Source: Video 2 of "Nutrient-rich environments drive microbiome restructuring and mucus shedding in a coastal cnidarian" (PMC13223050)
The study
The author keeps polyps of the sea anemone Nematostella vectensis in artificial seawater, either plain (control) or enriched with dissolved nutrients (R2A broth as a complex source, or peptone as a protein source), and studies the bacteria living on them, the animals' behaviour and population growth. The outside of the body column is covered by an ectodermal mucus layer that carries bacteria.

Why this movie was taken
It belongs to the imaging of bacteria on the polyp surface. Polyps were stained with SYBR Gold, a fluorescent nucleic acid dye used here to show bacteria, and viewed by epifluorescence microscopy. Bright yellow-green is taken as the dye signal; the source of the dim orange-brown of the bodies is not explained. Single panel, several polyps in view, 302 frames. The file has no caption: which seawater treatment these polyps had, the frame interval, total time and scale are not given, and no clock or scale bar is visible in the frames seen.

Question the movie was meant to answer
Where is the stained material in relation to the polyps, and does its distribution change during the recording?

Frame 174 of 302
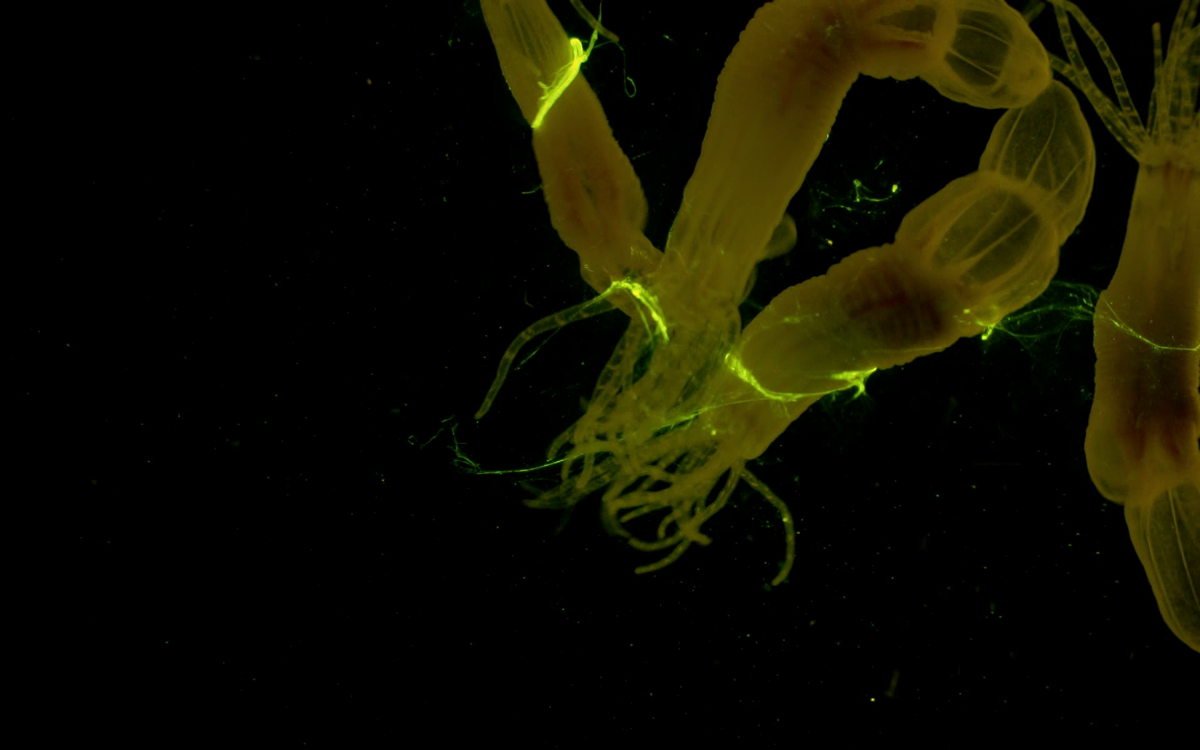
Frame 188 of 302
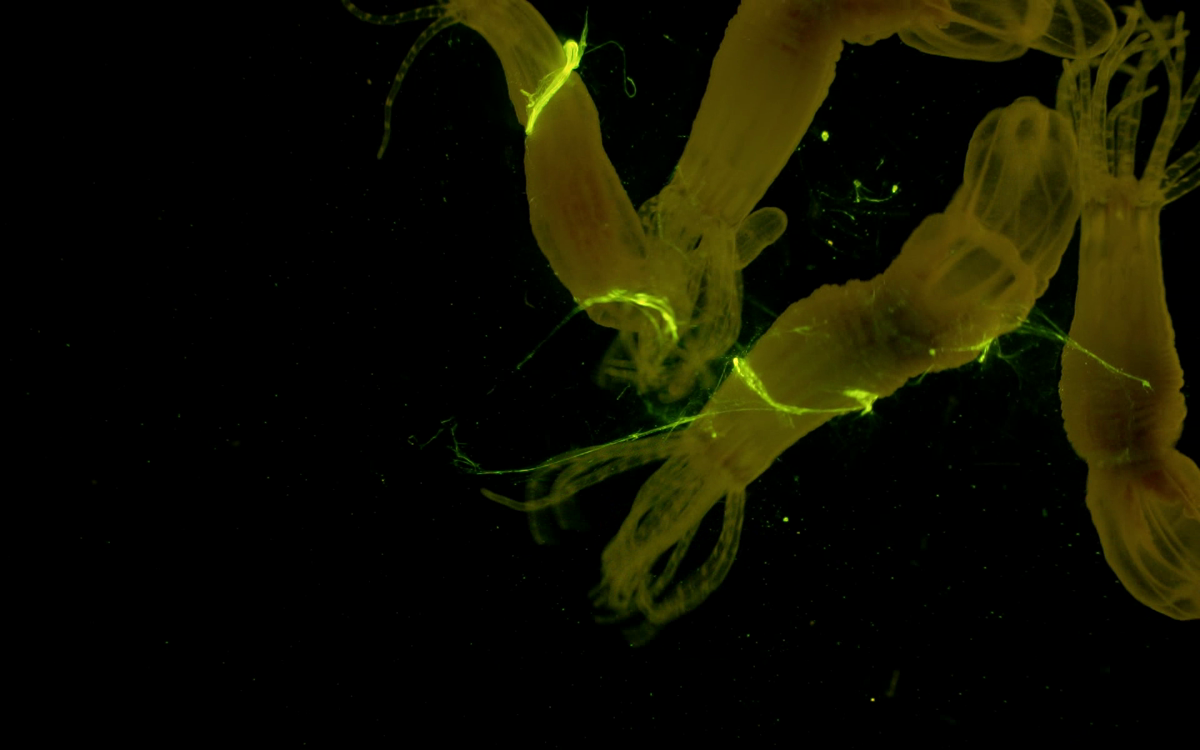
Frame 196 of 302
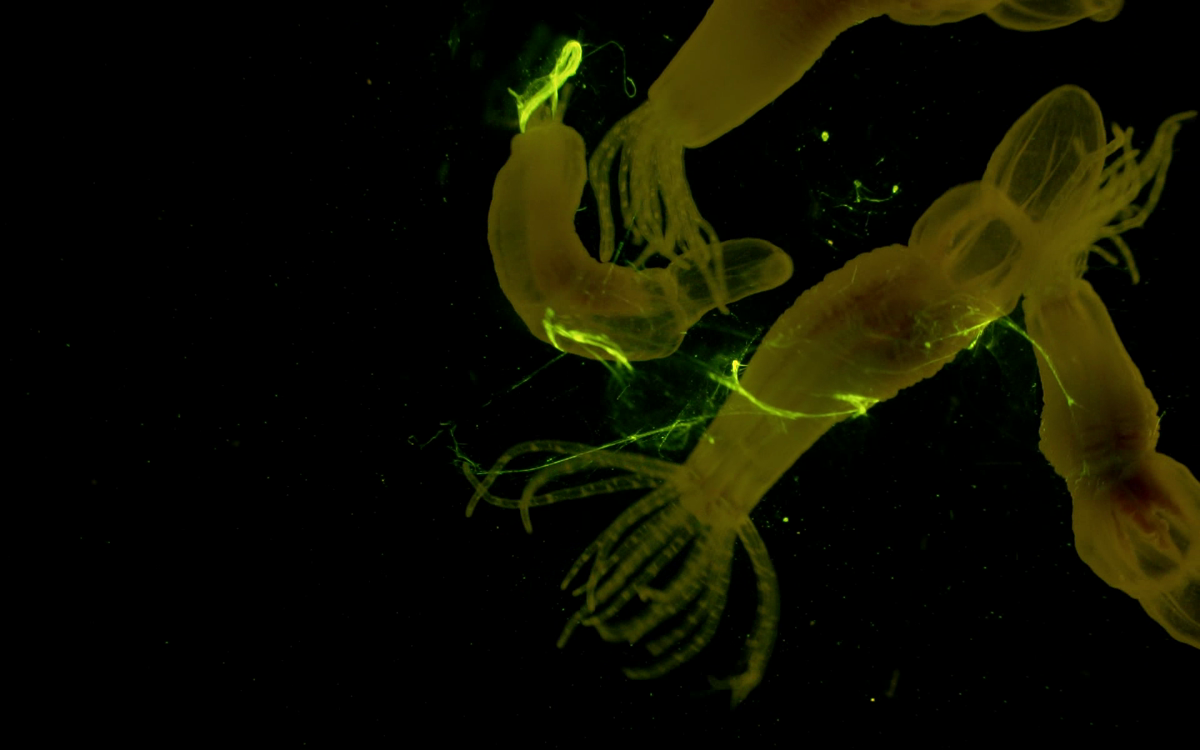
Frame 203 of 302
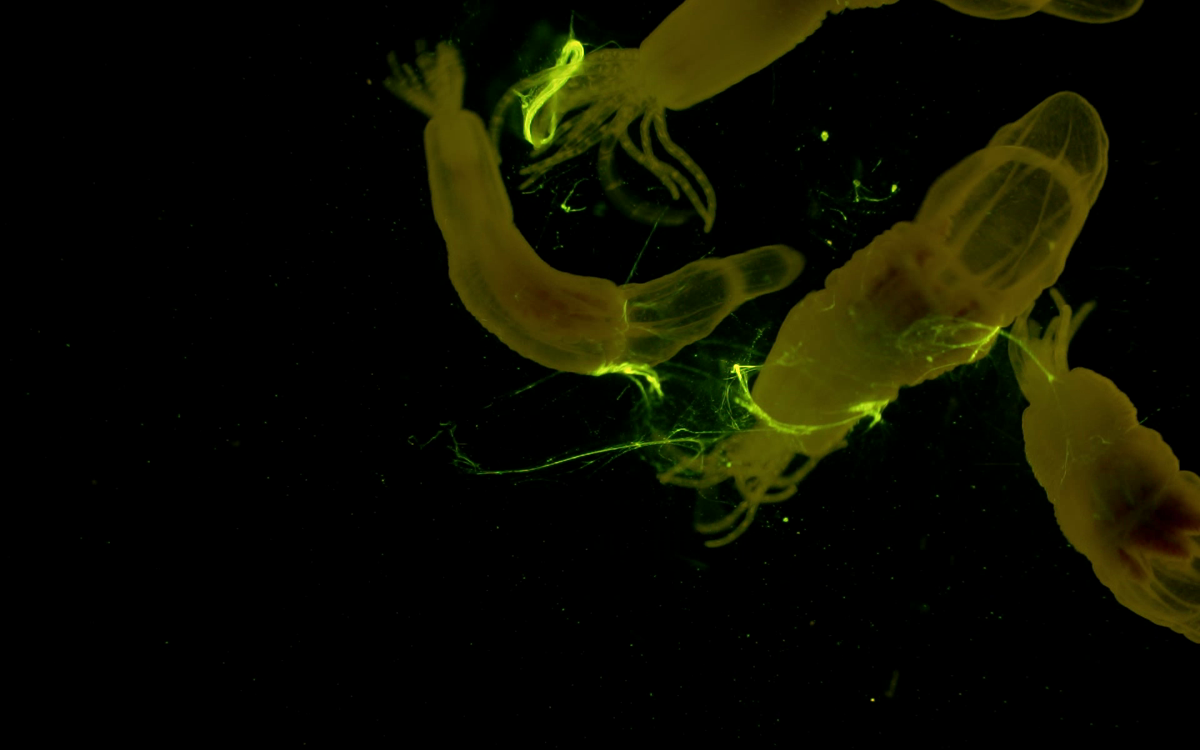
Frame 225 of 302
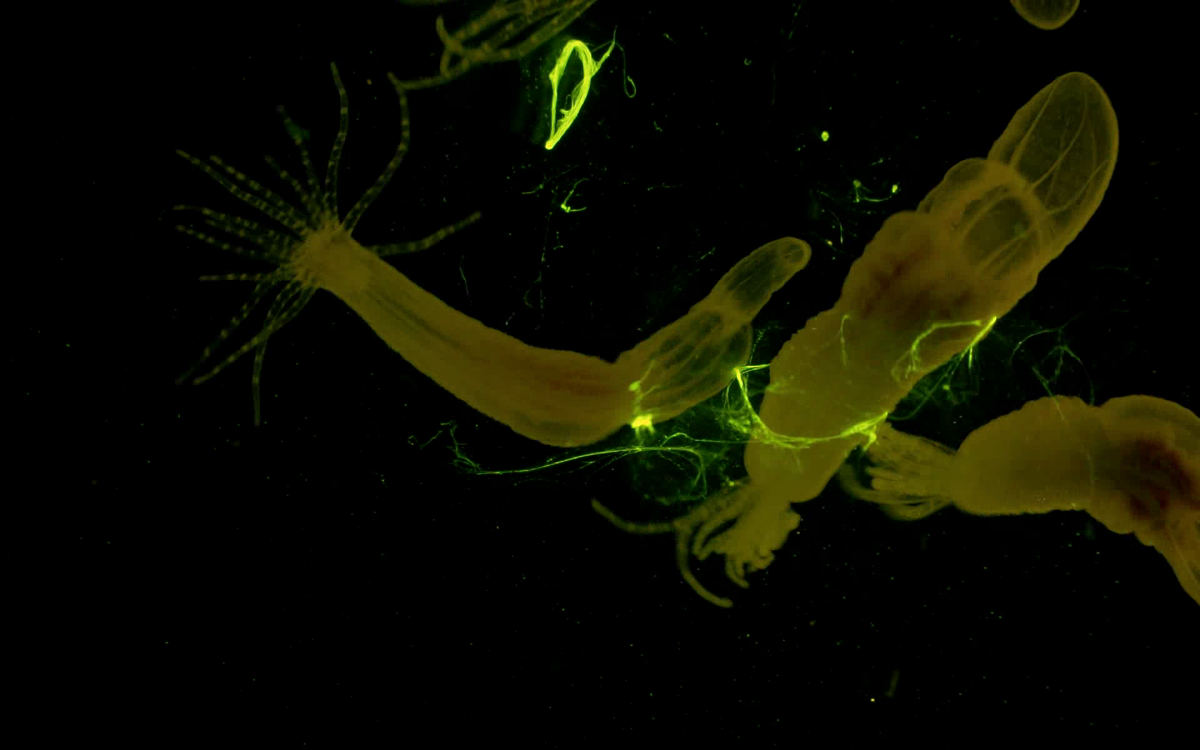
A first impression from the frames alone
A polyp pulls its head back through its own mucus collar and leaves the collar as an intact empty loop. Seen: the crown lies beyond the belt at 188-190. By 196 the head has contracted to the foot side of the belt, and at 198-203 the belt is an empty closed loop while the bare crown re-expands beside it. Inference: the collar slips over the collapsed crown, driven by retractor shortening, so the stained surface load leaves in one step instead of dispersing. This could be active cleaning or a by-product of a normal withdrawal. The background says mucus carries bacteria but does not describe this way of removing it.

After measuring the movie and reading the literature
Anemone backs out of its own slime ring
A small sea anemone folds its tentacle crown, slips backwards out of the slime belt around its neck and leaves the belt as an empty closed ring; the source paper already reports that such rings are shed at the mouth end.

Untested first: no movie compares polyps with and without a ring, none has a stated treatment or frame rate, and no muscle is manipulated. Function, trigger and the source of force therefore stay open.

The event is real. In frames 188-193 the uppermost polyp wears a bright belt just below its crown. The column folds at 194-195 with the crown still on the far side; at 196 the oral end is on the foot side, and by 198 the belt is an empty loop beside a bare crown. The loop is closed in projection: one large hole at all seven thresholds in frame 198 and in the late average, though at fewer thresholds in 199-201. Stained area does not fall, and nothing suggests a splice.

It repeats. In Video 1, 4 of 4 polyps leave a ring at the mouth end. Frame 70 catches the passage itself: a collapsed crown lying inside a closed ring, which is empty a frame later. In Video 3 the one polyp leaves its ring at the foot end. So 5 of 6 scored exits are at the mouth. The crown is visibly collapsed in 3 of those 5.

The first reading needs narrowing. Only the last step is sudden: stain had gathered into the belt over the preceding 150 or so frames. Crown contraction alone is not enough, since early contractions with the belt at mid-column released nothing. I also asked whether the ring is held still while the animal withdraws. During exit this holds in 2 of 6: here, where a neighbouring thread does not move, and in late Video 3. In Video 1 two rings are still afterwards but untestable before, and two, the central collar and the ring hanging from it, move. Anchoring is therefore a lead, not a rule.

The source paper reports the central behaviour: mucus rolls along the column, forms a detachable ring and is shed at the oral end, with dense bacterial staining, and it counts events by treatment. It leaves open whether this is defence or a direct nutrient effect. I did not find the crown's passage or the foot-end exit in the text; Supplementary Figure S1 could be read only as its legend. Besides the source, the nearest paper opened is on Hydra, where contraction leaves a dyed fluid layer behind.

Verdict: a correctly seen, repeatable instance of the paper's headline behaviour, with modest mechanical detail added. A neighbour's tentacles touching the animal beforehand remain an uncontrolled possible trigger.

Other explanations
(1) Belt lay on one side or tore: about 5% for the main event. Against: closed hole at all thresholds in f198 and the late mean, and Video 1 f70 shows a crown inside a closed ring. For: 3-D continuity not seen in the main movie.
(2) Ordinary withdrawal with ring loss incidental: about 50%, not exclusive of the mechanics above. For: neighbour's tentacles lie over this animal's foot region through about f164-195; a foot-end exit in 1 of 6. Against: contact lasted many frames before the withdrawal.
(3) Active shedding behaviour: about 45%. For: the paper counts more shedding under nutrients (Fig 2F; text). Against: some shedding in controls, 1 of 6 exits at the foot. Withdrawal rates with and without a ring were never compared.
(4) Irritation by dye or excitation light: cannot explain Video 1, 4 of 4 polyps in non-fluorescence imaging; not excluded as an aid in Videos 2-3.
(5) Splice or stage shift: rejected for f193-198. Video 3 does have large jumps at f243, 403, 433 and 647, so only its later part is used.

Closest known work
PMC13223050 (opened; source, nearest): same behaviour and same movie; ring formed by rolling and shed at the mouth end. Left as new: only mechanical detail (crown collapse during passage, 1 foot-end exit).
PMC10396340 (passages opened): Hydra contractions shed the fluid boundary layer, dye 'stayed behind as Hydra retracted'. Same: contraction leaves surface material behind. Differs: fluid, no solid ring. It cites sponges 'sneezing' mucus (Kornder 2022, not opened).
PMC8060496 (passages opened): no bacteria seen by SEM on Nematostella ectoderm; Aiptasia bacteria lie in mucus; nothing on ring shedding in those passages.
Coral mucus shedding (Glasl 2016) known only through the source's discussion, not opened. Searches found no earlier anemone ring shedding, limited to open-access titles and abstracts.

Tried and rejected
Duplicates and splice at the event: none found. One-sided belt: rejected after release by the hole test. First version of that test failed on a software error and was rewritten. Body segmentation: polyps merge into one component, discarded. Larger thread template lost its match after f196; a smaller one was used. Video 3 ring template: jumps before f671, unusable there. Anchoring as a general rule: tested in Video 1 and not upheld, so its probability was lowered. Stain on the column before and after was not quantified, so 'bacteria removed' rests on the belt alone; whether the stain is bacteria is the paper's reading. Polyps 2 and 3 of the main movie also back towards or out of mucus nets but overlap too much to score.

